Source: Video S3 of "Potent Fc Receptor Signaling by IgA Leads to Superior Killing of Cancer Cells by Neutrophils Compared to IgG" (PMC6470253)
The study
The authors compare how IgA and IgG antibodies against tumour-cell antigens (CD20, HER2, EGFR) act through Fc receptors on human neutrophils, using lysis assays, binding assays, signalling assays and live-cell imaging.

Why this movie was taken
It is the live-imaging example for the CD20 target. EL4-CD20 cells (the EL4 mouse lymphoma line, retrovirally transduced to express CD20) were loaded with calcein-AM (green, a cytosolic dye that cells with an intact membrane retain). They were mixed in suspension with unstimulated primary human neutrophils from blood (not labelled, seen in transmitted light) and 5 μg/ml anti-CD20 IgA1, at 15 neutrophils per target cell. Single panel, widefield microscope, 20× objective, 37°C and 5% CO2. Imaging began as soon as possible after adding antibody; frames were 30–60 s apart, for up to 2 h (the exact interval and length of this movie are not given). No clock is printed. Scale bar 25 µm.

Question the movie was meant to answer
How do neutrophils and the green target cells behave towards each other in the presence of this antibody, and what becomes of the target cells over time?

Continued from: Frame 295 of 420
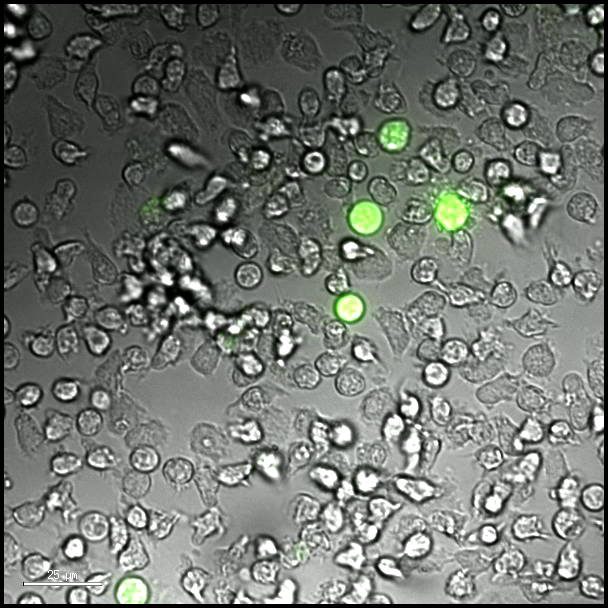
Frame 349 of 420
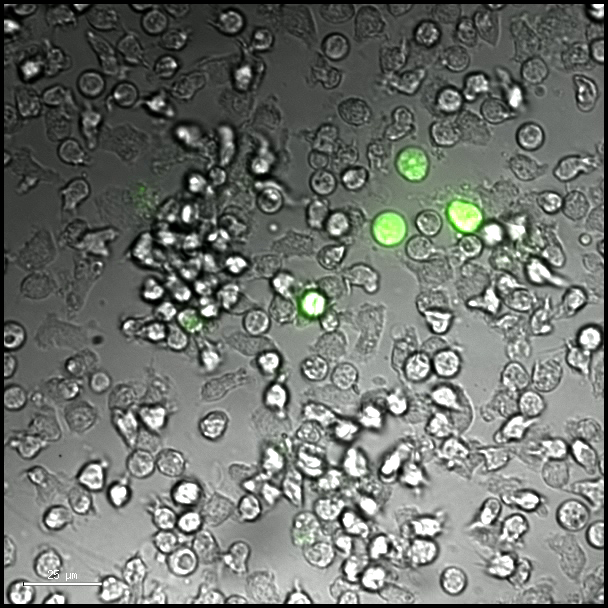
Neutrophils now close on the lower-central EL4-CD20 cell, the most consistently smooth target so far. Single neutrophils touch and leave it as it drifts toward the large aggregate, still round and bright. Near the end its centre becomes bright and refractile while few neutrophils touch it, and only afterwards do several crowd it, leaving a calcein rim. Rounding or lifting of the cell therefore fits the refractile look better than a neutrophil lying over it. The calcein still present argues against completed lysis, so whether this attack is lethal is open.

The spiky target alternates between angular and round, then ends wedge-shaped with a shorter fringe as neutrophils gather on one side, which fits renewed uneven traction.

The upper-right target stays mottled throughout, even with few neutrophils against it. My last note leaned too far toward overlying cells and traction; vacuoles or internal injury regain weight, though it still holds dye. The top target stays smooth.

The aggregate grows with a calcein-positive patch at its lower edge. This is the small patchy cell's remains, drawn into the aggregate and now on or inside a refractile neutrophil. The lower-left target, last at the field edge, is gone, so its fate is unknown.

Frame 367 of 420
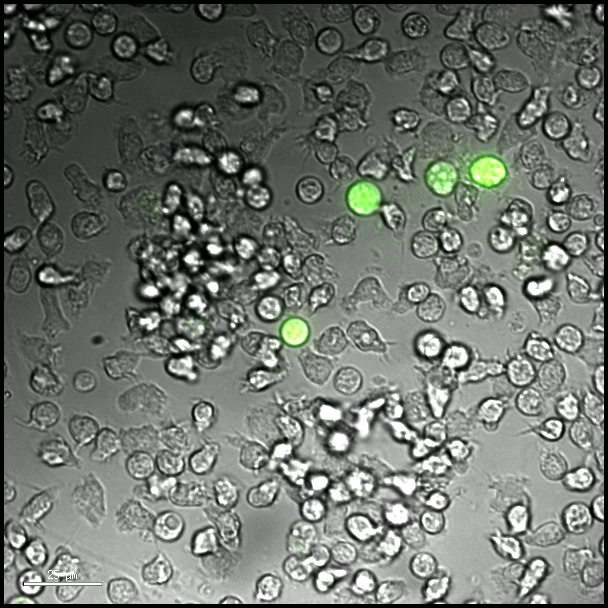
The lower-central EL4-CD20 cell survives the crowding that looked threatening in my last note. Its centre stays refractile at first, then calcein fills it evenly again as a round body, although neutrophils still touch one side. The calcein rim was therefore probably an optical effect of rounding, lifting or an overlying cell, and not a breach.

The spiky target goes from wedge-shaped to oval as it moves away from the neutrophils gathered on one side, consistent with traction easing. Faint calcein specks stay with those neutrophils, but they are the remains of the mottled cell, which this cluster has held since that cell broke up. They are therefore not evidence of material pulled from the spiky target.

The upper-right target comes to lie beside the spiky one and still shows rounded dark gaps, with few neutrophils pressing on it. That supports vacuoles or internal injury, with the membrane still holding dye. The top target stays smooth, with one tapered neutrophil touching it at the end.

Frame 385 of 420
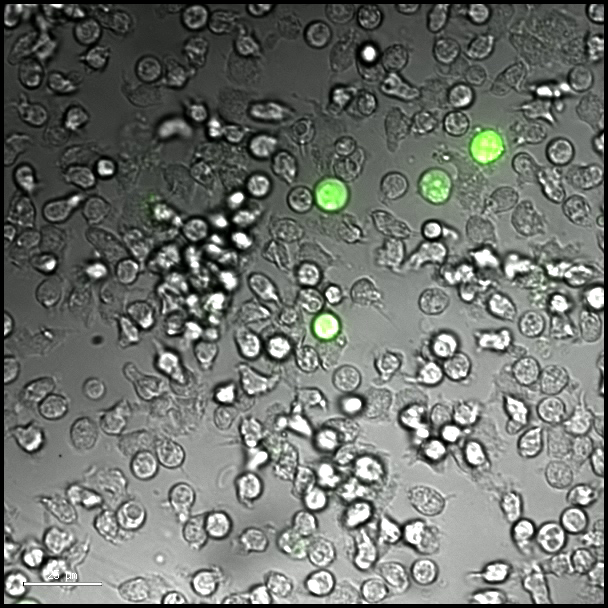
The four EL4-CD20 cells still in view keep their calcein, so neutrophils again attach and regroup without new lysis. The spiky target separates from the upper-right one early and changes from oval to round, with only short strands and beads at its edge. Few neutrophils press on it then, which fits eased traction. Its fill now shows darker gaps, perhaps vacuoles, but its outline is intact.

The mottled cell's remains stay with their neutrophils: the calcein specks shift with a lengthening cluster well away from any bright target. Neutrophils are therefore holding target material long after the target was lost, although whether it is swallowed or only gripped between them is unresolved.

Several neutrophils surround the lower-central target, some rounded and one thinly spread beneath its edge. It stays round, and its bright refractile centre returns without dye loss, so this look is not a sign of rupture. The upper-right target remains mottled with little contact, again favouring an internal change. The large lower aggregate breaks into smaller groups.

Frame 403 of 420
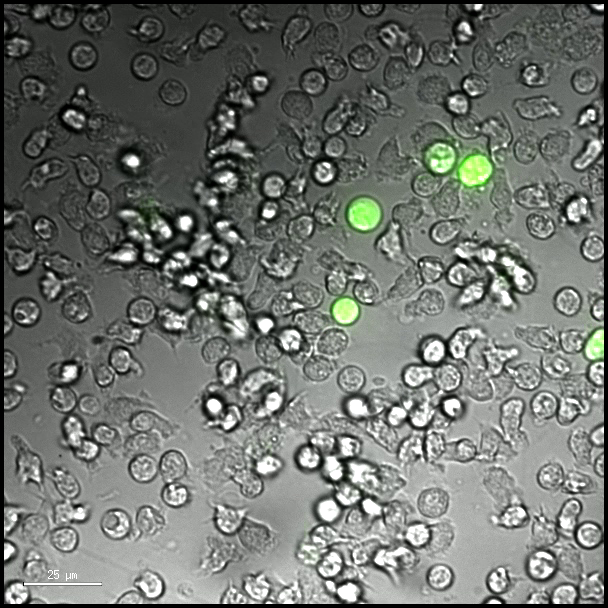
The surviving EL4-CD20 cells still hold their calcein, so neutrophils again engage and release targets without new lysis. The top target becomes uneven early, when a round neutrophil touches one side and a ragged one borders another, then moves away round and almost evenly filled. The lower-central target keeps neutrophils close throughout, yet its bright refractile centre fades to an even calcein fill, again without rupture.

The upper-right target's calcein gathers into coarser clumps around rounded dark gaps, at first with little neutrophil contact. That strengthens the case for vacuoles or slow internal injury behind a membrane that still retains dye. It and the spiky target, now round with a short fringe, come together again, so their adhesion is repeatable but not lasting.

Neutrophils keep reorganising: the lengthened cluster compacts around the mottled cell's faint remains, and the large upper-left aggregate, bordered by the old remnant, sends out a column. Neither holds a calcein-bright target, so target debris may anchor them, with neutrophil-neutrophil adhesion or LTB4 as other explanations. Another calcein-bright target enters at the field edge, its history unknown.

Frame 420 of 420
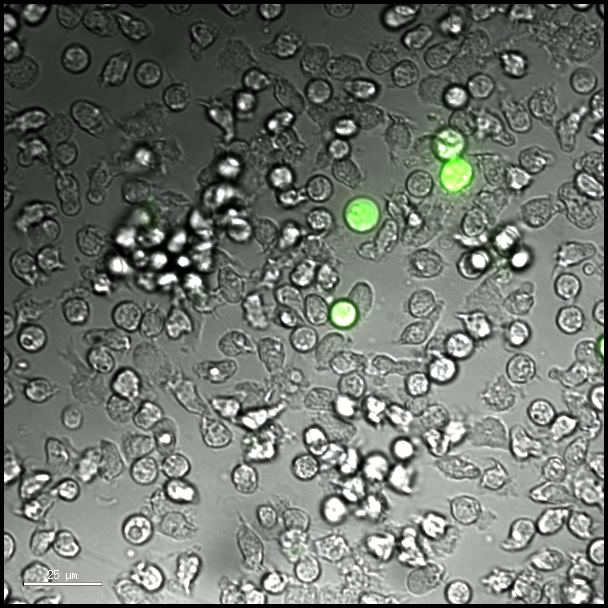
Neutrophils end the movie still engaging EL4-CD20 cells without new lysis, as all four followed targets keep their calcein. The upper-right and spiky targets stay in contact and pivot around each other. The upper-right cell's dye remains split around sharp dark gaps, consistent with vacuoles or internal injury behind a sealed membrane, while the spiky cell keeps a bright, speckled body and only a short fringe. The lower-central target regains its refractile centre between two closely apposed neutrophils, and the top target stays round and largely even. The target at the field edge slips almost out of view, so its fate is unknown.

The debris of lost targets is still here. The mottled cell's specks stay in a tight neutrophil group, a faint patch remains close to where the bright lower target disappeared, and the old remnant borders the large aggregate, which draws in its column.

Over the movie, then, reversible contact is the common outcome, but loss is not rare among cells whose fate can be followed: four survive, three are probably lost (the bright lower target, the mottled cell and the small patchy cell), and the speckled cell at the left edge may be a fourth. Without a no-antibody comparison, none of this can be credited to IgA alone.

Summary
Anti-CD20 IgA1 should bridge CD20 on EL4-CD20 cells to FcαRI on neutrophils; in other work, FcαRI clustering activates killing and releases LTB4 (PMC6448004). No clock is printed. The 420 frames hold only 70 different images, each shown six times, so at 30–60 s per image the movie spans about 35–70 minutes; I give times as frames. From frame 1, polarised and spread neutrophils surround mostly calcein-bright targets, although a mottled target, a small patchy cell and a remnant are already abnormal. By frames 25–61 neutrophils attach, deform targets and let go. Between frames 73 and 79 one bright target loses about nine-tenths of its signal in a single image step, leaving faint patches on its neutrophils; a speckled cell at the left edge disappears at the same step. At frames 175–193 the mottled target loses more than half its signal in one step and is broken up. At frames 247–253 the small patchy cell is captured and its peak signal falls by about 70%. Four followed targets survive repeated contacts to frame 420.

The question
The movie answers partly. Neutrophils clearly contact and reshape EL4-CD20 cells in mostly short, reversible engagements (frames 25–61, 253–295 and 349–420). Loss of calcein occurs under close neutrophil contact: of the calcein-positive cells whose fate can be followed, four survive, three are probably lost and a fourth loss is uncertain. Only one of the lost cells, the bright lower target, looked healthy beforehand, so neutrophils may favour damaged cells or finish cells already dying. Faint calcein remains with neutrophils at these sites long afterwards (frames 79–420), which supports uptake or gripping of target debris; biting from a living target stays probable but unproven. With no antibody-free control and no death dye, neither contact nor loss can be assigned to IgA1. Slow dimming is not evidence of death, since even the smooth top target fades by roughly 40%, probably through bleaching or dye efflux.

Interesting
1. The spiky target keeps its bright body while its fringe lengthens, beads and shortens (frames 85–420). It may survive nibbling by resealing its membrane, but the fringe was already present at frame 1, so blebs or tethers are possible. Confidence is moderate. Membrane and cytosol dyes, a death dye, confocal imaging and FcαRI blockade would test this.

2. The upper-right target becomes mottled, recovers, then shows persistent dark gaps with little neutrophil contact (frames 331–420). Vacuoles or slow injury behind a sealed membrane could explain this. The mottled target and the small patchy cell looked similar before they were lost, so this may mark vulnerable cells. Confidence is low to moderate, because focus contributes. Z-stacks, lysosome and caspase reporters, and target-only controls would help.

3. Neutrophil aggregates lack a bright target but often contain or border faint calcein remains: one packs around the broken mottled cell (frames 193–420), and another lies between the old stationary remnant and the patchy cell's remains (frames 295–349). Debris may anchor the swarms, with LTB4 relay or neutrophil-neutrophil adhesion as alternatives. The association is clear in these two, its cause is not. Antibody-free controls, LTB4 receptor or β2-integrin blockade, and a second label for dead targets would separate these.

